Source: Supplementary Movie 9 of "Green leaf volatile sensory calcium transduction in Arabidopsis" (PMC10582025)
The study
The authors expose Arabidopsis plants carrying a fluorescent calcium sensor to volatiles released by damaged plants, or to single pure volatiles, and image cytosolic calcium in real time in leaves and in particular leaf tissues.

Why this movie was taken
It is one of a set comparing tissues, each with the sensor under a different tissue-specific promoter. Here GCaMP3 (green, brighter when cytosolic calcium rises) is driven by the RBCS1A promoter, used for mesophyll cells. The plant is exposed to (Z)-3-hexenal (Z-3-HAL), a green leaf volatile, evaporating from a solution 5 mm from the tip region of leaf 1. The methods describe 10 µl, in DMSO, in a cut plastic tube; plants were about two weeks old. Single panel, leaf-scale view. The printed clock runs from 0 to 1200 s over 271 frames (about 4.4 s per frame if evenly spaced). The exact moment of application is not marked in the two frames seen, and they show no scale bar.

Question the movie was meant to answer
Does the calcium signal in mesophyll cells change during Z-3-HAL exposure, and if so, when and where in the leaf?

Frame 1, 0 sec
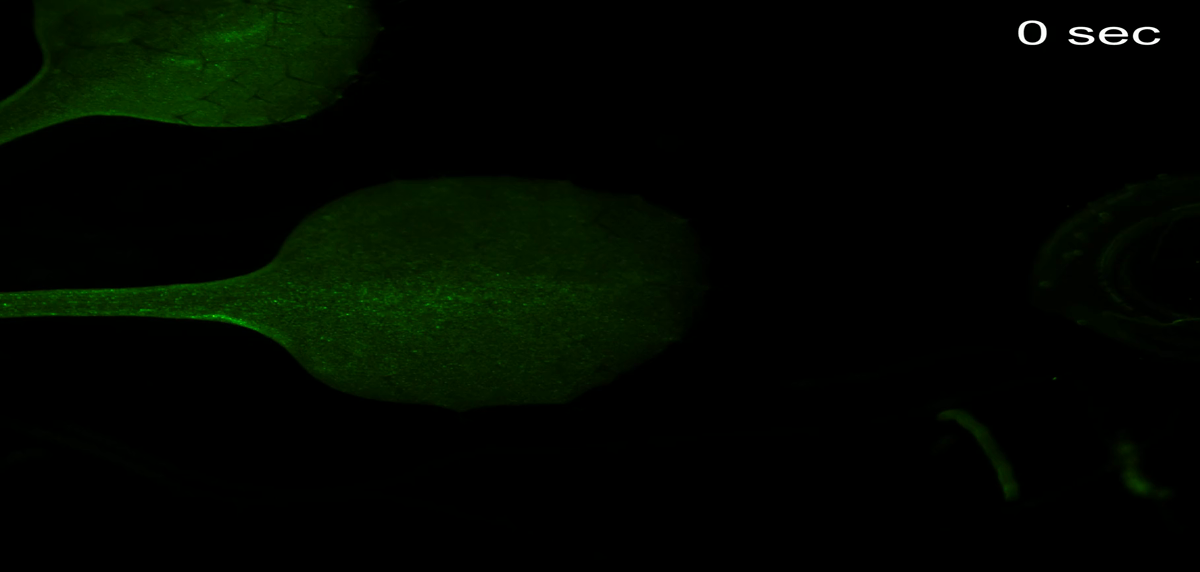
The mesophyll of this leaf appears to be at rest, with cytosolic calcium low: GCaMP3 is dim across the blade, with no bright patch or front at the tip, the part nearest the source. Mesophyll cells are the photosynthetic tissue between the two epidermal layers, bordering air spaces that open to the outside through stomata. Plant cells generally hold cytosolic calcium near 100 nM by pumping it into the vacuole, ER and cell wall, so opening channels lets it flood in within seconds.

Damaged leaves make (Z)-3-hexenal from membrane lipids within seconds to minutes. The experiment asks whether its vapour makes an intact neighbour's mesophyll raise calcium, an early step that can lead to defence gene expression. The vapour probably enters largely through stomata, so timing should depend on diffusion and uptake as well as signalling.

The petiole and the tissue along the midrib are somewhat brighter and speckled. Because GCaMP3 is read at one wavelength, this could reflect more sensor, thicker tissue or focus rather than higher calcium. In the neighbouring leaf, dark lines divide the signal into a vein-like network, as expected if the RBCS1A promoter favours mesophyll over veins. The rounded structure facing the tip is probably the tube; whether it already holds volatile is unclear.

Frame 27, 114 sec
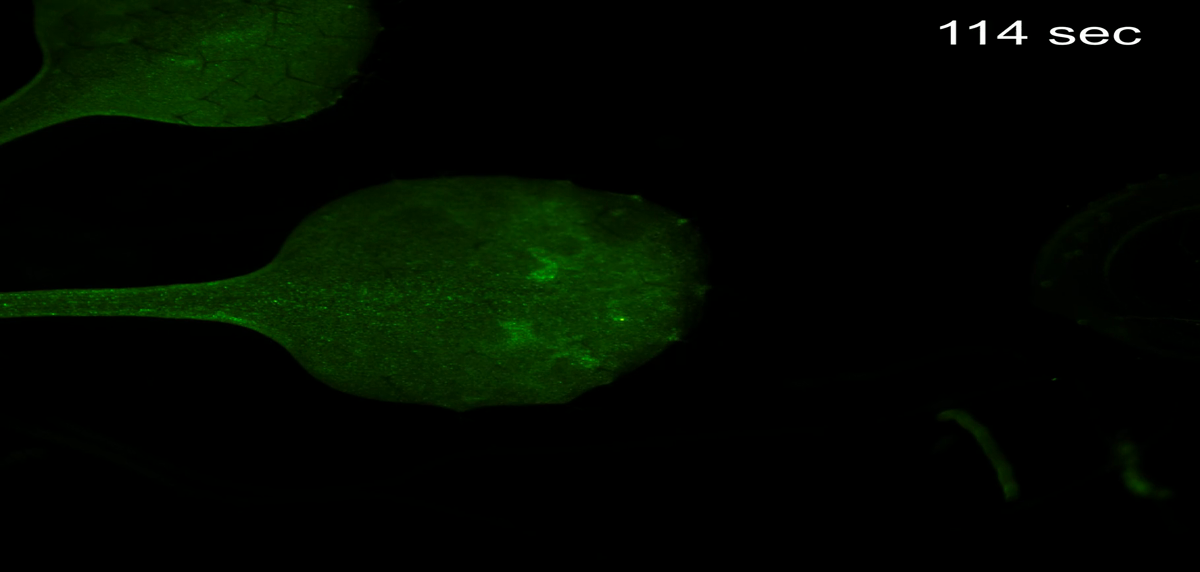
Mesophyll in the tip half of leaf 1 is raising cytosolic calcium, in a weak rise that began at the extreme tip and is spreading toward the base. GCaMP3 is steady for about 25 s. The outermost tip, with small bright points on its margin, starts to gain at about 35–40 s, tissue behind it at 60–75 s, and the middle of the blade only at about 100–110 s. Mesophyll near the petiole is almost unchanged at 114 s and the neighbouring leaf shows only a trace at its edge, so this is a local response on the side facing the source, not a change in illumination.

On this graded background, stronger patches appear from about 90 s, set back from the extreme tip on both sides of the midrib, and intensify in place. Onset therefore follows distance from the source, as expected if vapour arrives progressively or a signal passes inward, but strength does not. Vapour probably enters unevenly through open stomata, though cells may also differ in sensitivity. The marginal points may be hydathodes, whose pores stay open. Calcium channels have presumably opened, but whether calcium comes from the cell wall space or internal stores is not visible. Since application time is unmarked, 35–40 s is not a true latency.

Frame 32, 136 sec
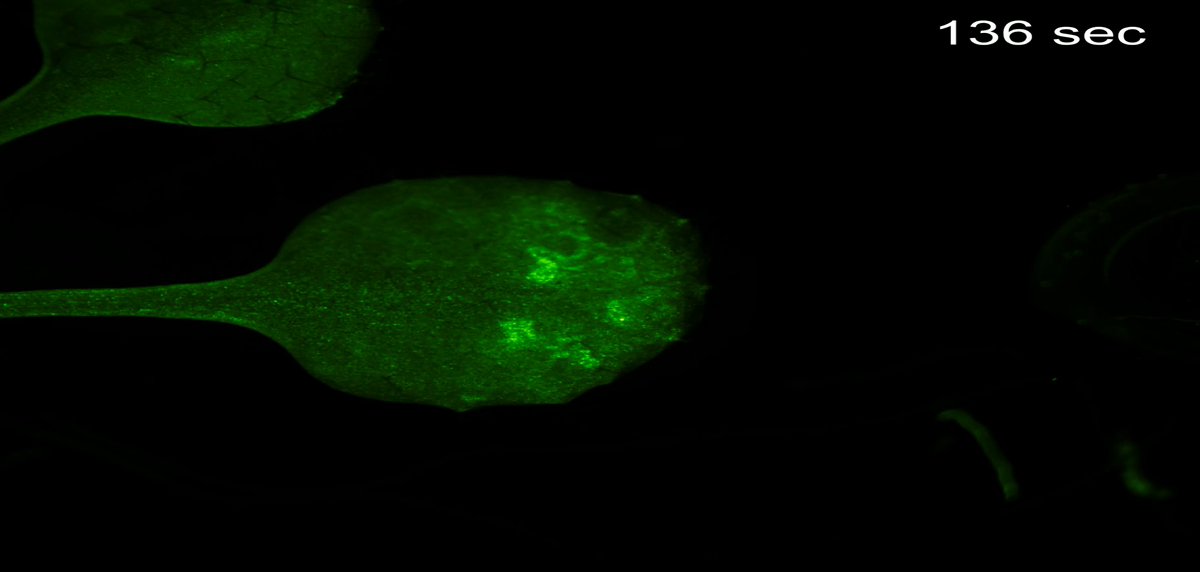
Mesophyll cells in the tip half are still loading calcium faster than they clear it. The patches lit at 114 s gain roughly half again or more by 136 s while keeping nearly the same outlines, and the tissue between them brightens more weakly. GCaMP3 rises and falls in well under a second in animal cells (PMC4630588), so this slow climb reflects the tissue: probably volatile is still accumulating in the leaf, or more cells are joining within each patch. Pumps should already be removing calcium, but no patch has begun to fall.

The patches resolve into bright grains, perhaps single cells or small groups, and some have abrupt, angular edges. A signal passing freely from cell to cell should blur such edges, so local exposure or sensitivity probably shapes the patches. Dim islands persist beside responding cells, through low response or poor focus. A faint new patch appears on one side margin.

The weak early rise has meanwhile moved on into the basal half, where mesophyll gains about a quarter without forming bright patches, later nearer the petiole. The neighbouring leaf is no longer quiet either: its edge nearest the source gains about half and the outer blade just begins to brighten, the order expected if vapour is now reaching it.

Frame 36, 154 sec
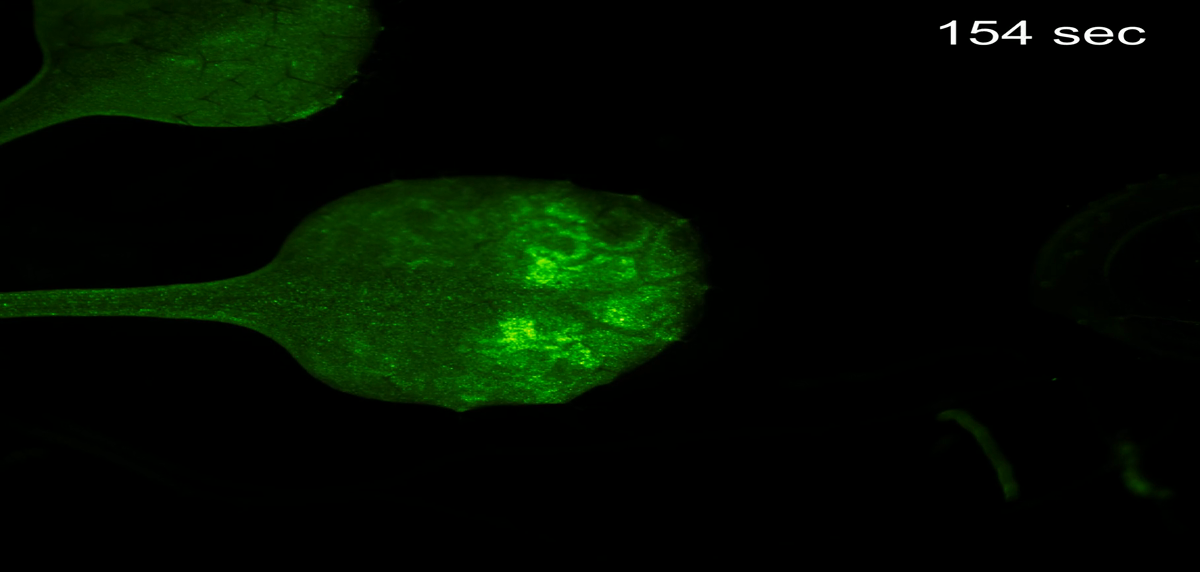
Mesophyll calcium is still rising throughout leaf 1, with the tip half now filling in between the first patches. The early patches keep brightening in place, but by 154 s the weaker cells around and between them have also brightened, toward the tip and the side margin, so separate spots are merging into broad responding areas. No patch declines, so net calcium entry still outweighs removal. The later cells probably reached threshold later because they received volatile more slowly or are less sensitive; cell-to-cell relay could contribute.

Dark branching lines now stand out between bright areas near the tip. Their course suggests veins, but the same tissue was no dimmer than its surroundings at rest, so sparse sensor does not explain them: these cells are brightening too, only more slowly. Tissue over or beside veins may receive volatile later, perhaps through fewer stomata or less air space. A rounded area near the tip likewise lags behind its rim.

The basal half gains about another quarter, and its first mottling appears as the weak rise reaches the tissue next to the petiole. This completes a tip-to-base order of onset that took roughly 100–115 s to cross the blade. In the neighbouring leaf the outer blade is now about a third above rest.

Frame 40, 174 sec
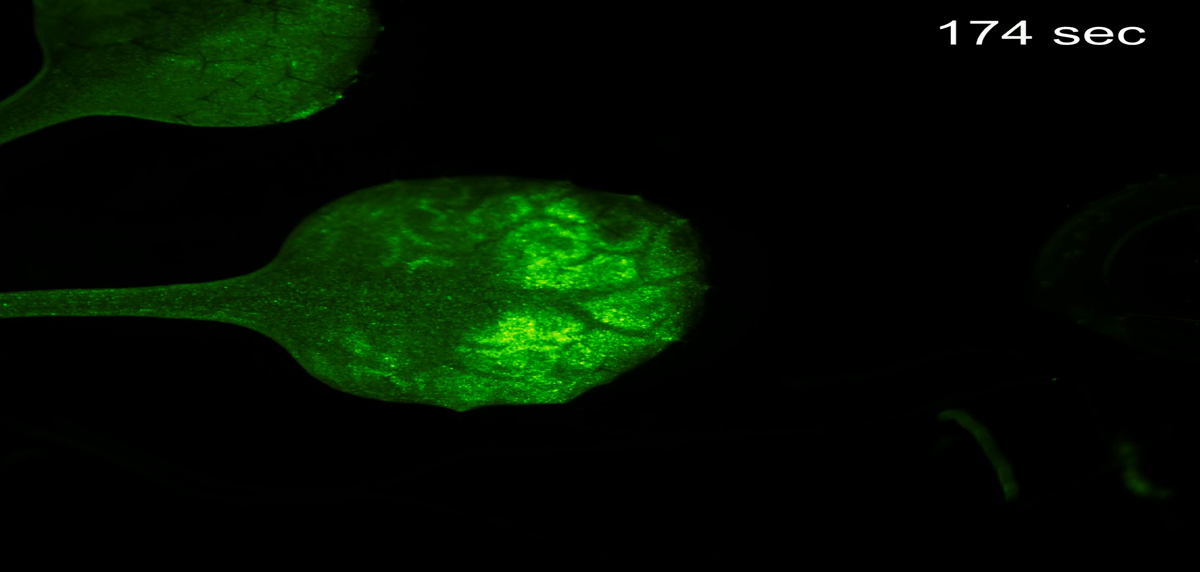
Mesophyll calcium in the basal half of leaf 1 is now condensing into bright patches, while the tip half fills in almost completely between its dark lines. The mottling at 154 s strengthens along both sides of the blade, with dimmer tissue between some patches and the tip response. These patches brighten in place on a rise that had already arrived in order from the tip, so vapour reaching each area from outside explains them well, though a hidden relay isn't excluded. Small gas molecules cross millimetres of air in seconds, so the tip-to-base delay probably reflects slow build-up and uptake to a threshold dose. In the study's companion movie of a leaf separated from its plant, the unexposed leaves stayed quiet, which favours the airborne route.

The earliest patches still gain about a fifth, but only half as fast as in the interval before, while one of them extends toward the base. Entry and removal of calcium may be approaching balance at their centres.

Tissue along the basal midrib is only slightly above rest and the petiole barely so, giving no sign of a signal racing ahead down the main vein. The neighbouring leaf brightens clearly, its outer mesophyll now about 60% above rest.

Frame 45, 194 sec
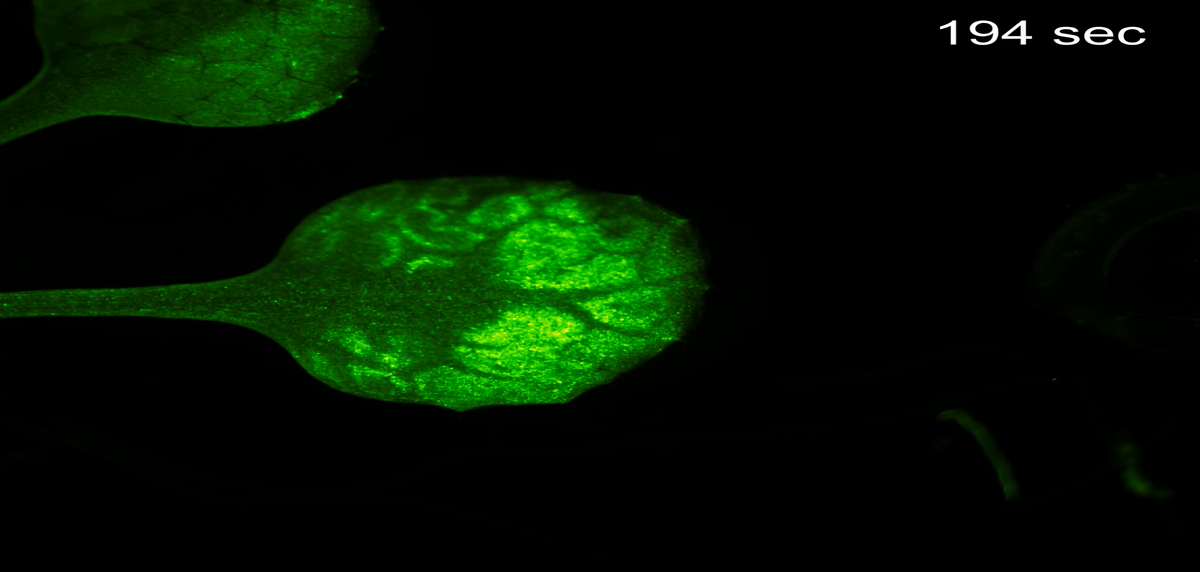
Mesophyll calcium keeps rising over most of leaf 1 by filling in areas that had responded incompletely and by strengthening the basal patches, but the first cells to respond are reaching their peak. GCaMP3 levels off at about 190 s across the extreme tip and in the centre of the large patch across the midrib, so entry and removal there are now in balance, while that patch's edges still gain and widen toward the base. Beside the midrib, a compartment that was brighter around its rim becomes almost evenly bright by 194 s.

In the basal half, mesophyll responds in arcs and short bands that sharpen largely in place around dimmer islands. The rim-first filling could mean that volatile reaches some cells sooner or that they respond faster; short-range relay inward is also possible, since neighbouring mesophyll cells are often joined by plasmodesmata. Single-wavelength imaging cannot separate these. The dark lines between patches stand out most strongly now, because the tissue along them is still rising slowly.

Tissue along the basal midrib follows the same slow course, about a third above rest, and the petiole stays low. The neighbouring leaf's outer mesophyll has nearly doubled its resting signal, a delayed response probably to spreading vapour.

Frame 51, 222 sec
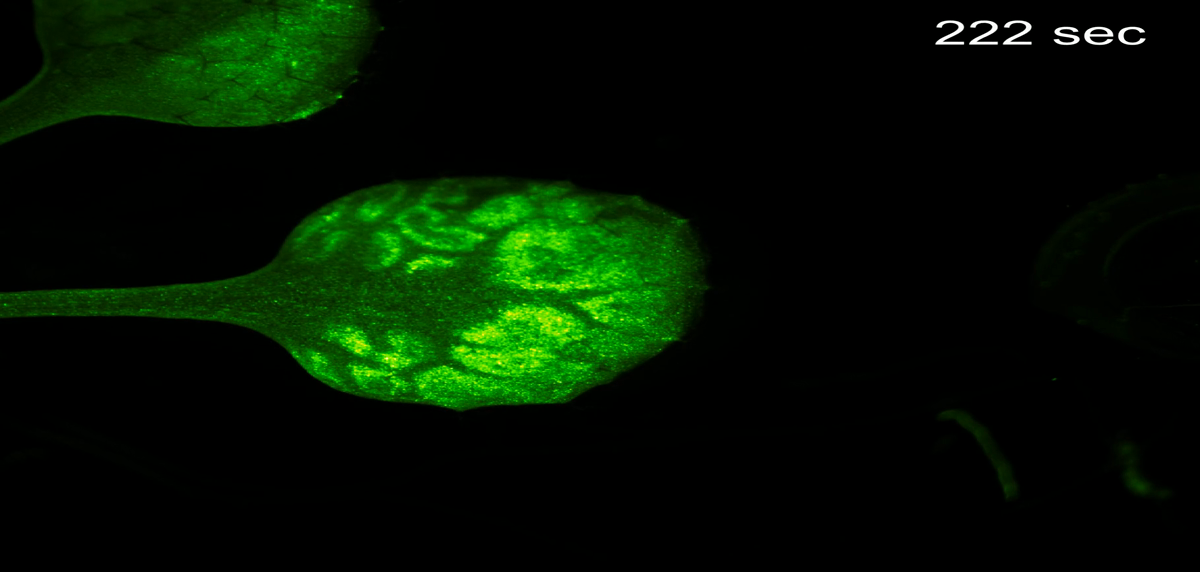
Mesophyll calcium in leaf 1 has begun to fall in the earlier-responding tip half while still rising toward the base, so the response now has a recovery phase. GCaMP3 dims across the extreme tip, in the centre of the large patch across the midrib, and over the middle and tip side of the rounded compartment beside the midrib, whose basal rim still brightens at 222 s. In these falling areas, removal by pumps and exchangers now probably exceeds entry, through channel closure, desensitisation or a falling local dose as cells reduce the aldehyde to the alcohol, which intact Arabidopsis leaves do within minutes (PMC3340338). Cytosolic acidification could also dim the sensor, but reduced illumination would not spare the base.

The compartment's centre filled later than its rim but reached a similar brightness and is already turning over, so its cells probably respond later and more briefly, not more weakly.

In the basal half, mesophyll patches strengthen and widen on both sides, as expected if this tissue is at an earlier stage of the same rise and fall. Tissue along the basal midrib also rises, slowly and without patches, to nearly half above rest.

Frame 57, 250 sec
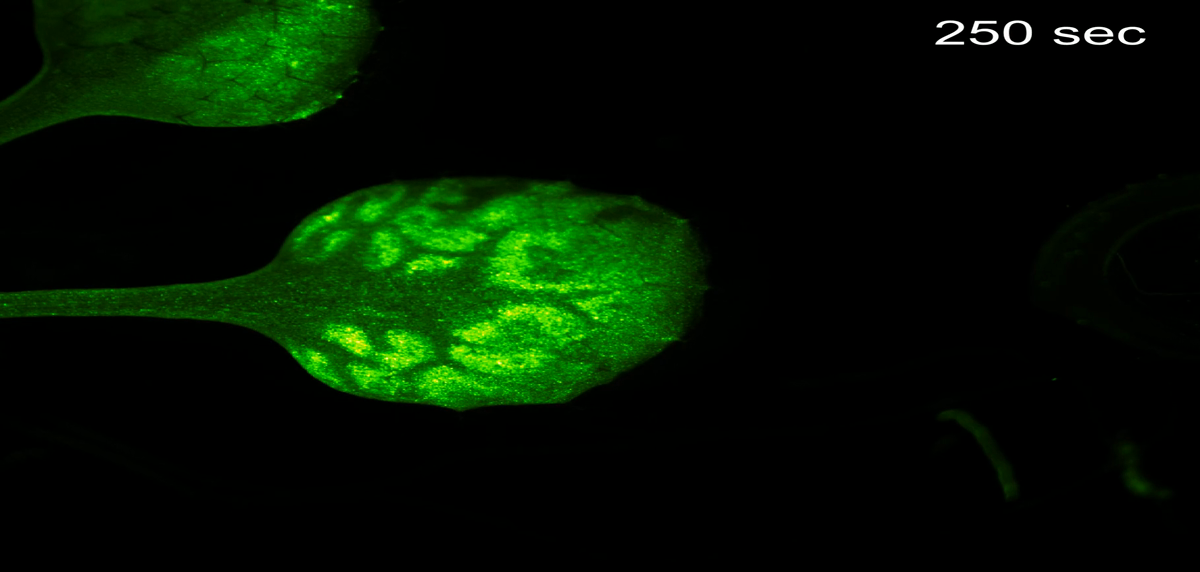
Mesophyll calcium is now recovering across more of the tip half while still rising toward the base, so the response is shifting baseward. GCaMP3 fades gradually over the tip side of the rounded compartment, leaving a bright C-shaped rim mainly on its basal side. The large patch across the midrib also dims through its middle, leaving brighter arms along its edges. Cells nearest the source are falling while more distant ones still climb. This makes a simple loss of vapour from the air less likely than local shutoff: probably channel closure or desensitisation, calcium removal, or breakdown of the aldehyde inside the cells.

In the basal half, arcs thicken and partly fill into broader patches, most strongly near the petiole, suggesting continued recruitment within compartments. The dark lines in the tip half grow less distinct: the tissue along them has not begun to fall while its flanks have. Tissue along the basal midrib keeps gaining slowly, to over half above rest, so cells near veins seem to respond late and slowly, not to stay silent. The neighbouring leaf's outer mesophyll brightens strongly around its dark veins, to about 2.6 times rest, strengthening the case for a delayed response there, probably to spreading vapour.

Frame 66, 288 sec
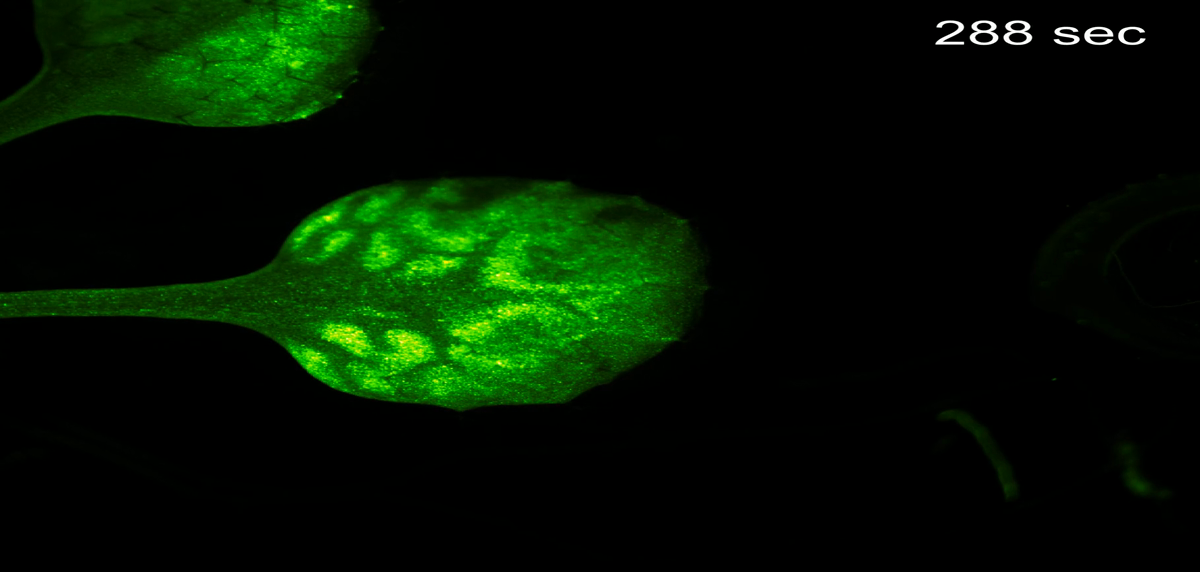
Recovery is spreading baseward through leaf 1's mesophyll, and the basal half is now nearing its peak. GCaMP3 keeps fading gradually in the two large tip-half patches: the C-shaped rim thins to its basal side, and the arms across the midrib dim, most clearly the one toward the leaf margin. This decline unfolds over tens of seconds, slower than the sensor's own off-rate, so it probably reflects calcium influx tapering while pumps and exchangers work, with cells dropping out at different times.

Near the petiole, mesophyll patches stay bright, and one beside the midrib fills in slightly, but few new patches are recruited. Some patches farther along the blade already soften, so the basal half is no longer rising as a whole. The former dark lines in the tip half now slightly outshine the tissue beside them, because they hold their level while that tissue falls.

The neighbouring leaf's outer mesophyll brightens further, to about three times rest, while leaf 1's tip falls, again favouring local shutoff over vapour simply running out. Tissue along the basal midrib continues its slow, even rise and the petiole gains slightly. Neither leads the blade, so spread through air remains the likelier route, although signalling within veins could escape this reporter.

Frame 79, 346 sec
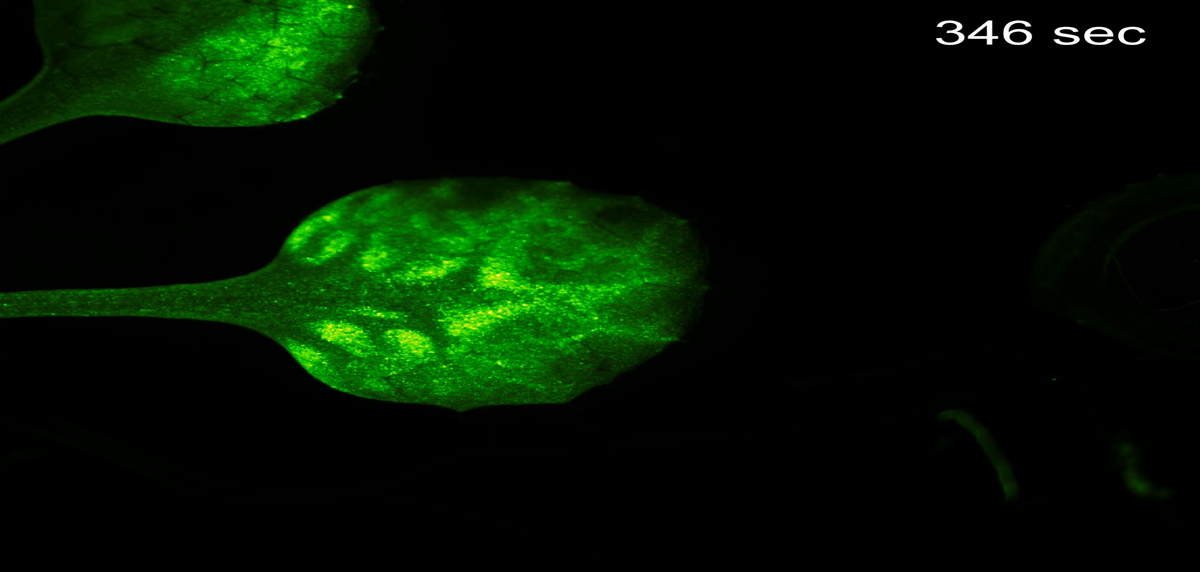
Mesophyll calcium in leaf 1 is now falling in most of the blade, and recovery runs from margin toward midrib as well as from tip to base. GCaMP3 fades steadily in the outer patches of the basal half, which lose their outlines, while patches flanking the midrib stay bright with shrinking edges. The C-shaped rim is reduced to its corner near the midrib, and the arm across from it also survives mainly on its midrib side. In the tip half the fall is levelling off well above rest.

About a third of the blade still rises, mostly tissue along the midrib and the branching lines that were dark earlier, which are now clearly brighter than their surroundings. A thin strip beside the basal midrib brightens most visibly. Cells near veins probably receive volatile later, perhaps through less air space or fewer stomata, or clear calcium more slowly. Signalling from the vein is also possible: a companion movie with a vein and bundle-sheath reporter shows those cells responding too. But the strip does not lengthen along the midrib, and the petiole gains only slightly.

The neighbouring leaf's outer mesophyll peaks near 330 s while its edge already dims, so its delayed response follows the same margin-first order.

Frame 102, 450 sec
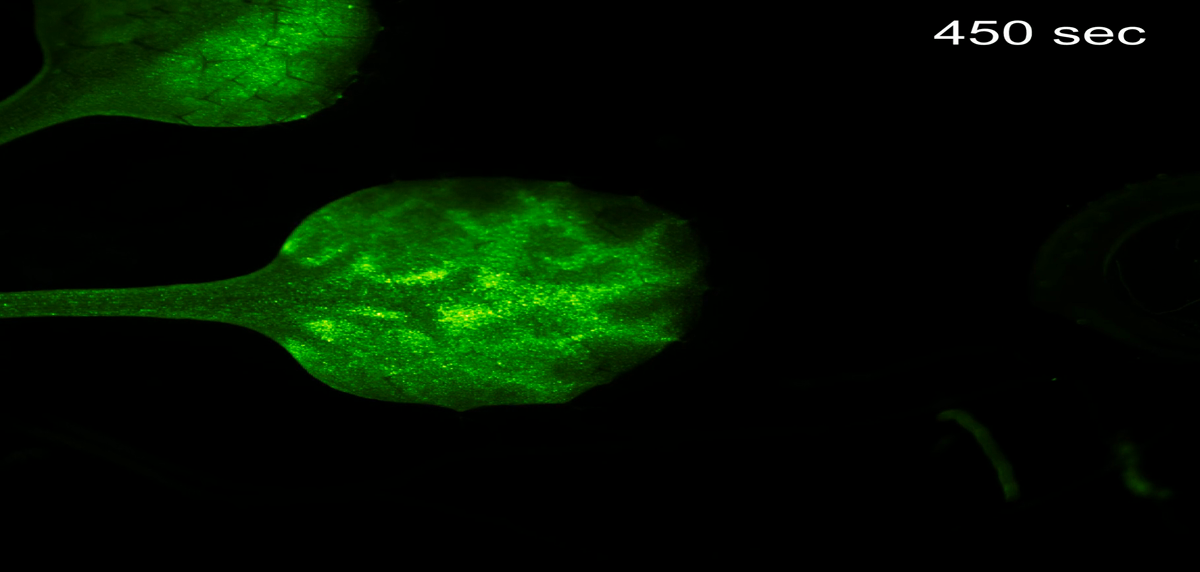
Mesophyll calcium in leaf 1 is now moving in two directions: it keeps falling in the basal half and at the margins, but part of the tip half stops falling and starts to rise again. GCaMP3 in the middle of the large tip-half patch reaches its low point near 350 s and is about 12% higher by 450 s, and the rounded compartment turns upward from about 390 s. These cells recovered first, so their channels may have regained sensitivity while volatile persists; a secondary signal is also possible.

In the basal half, the pair of patches beside the midrib that were brightest at 346 s shrink and blend into their surroundings, while those toward the margin lose about a third of their signal. The longest-lasting signal sits in short bands flanking the midrib, and tissue along the midrib still gains slightly. The late strip stays lit without lengthening, so it gives no evidence of a signal travelling along the vein.

At the extreme tip, dim wedges deepen between streaks that are brightening again, so cells there are diverging. The neighbouring leaf's outer mesophyll now dims modestly, ahead of it the margin. A declining airborne dose could contribute there, but would not by itself explain the renewed rise in leaf 1.

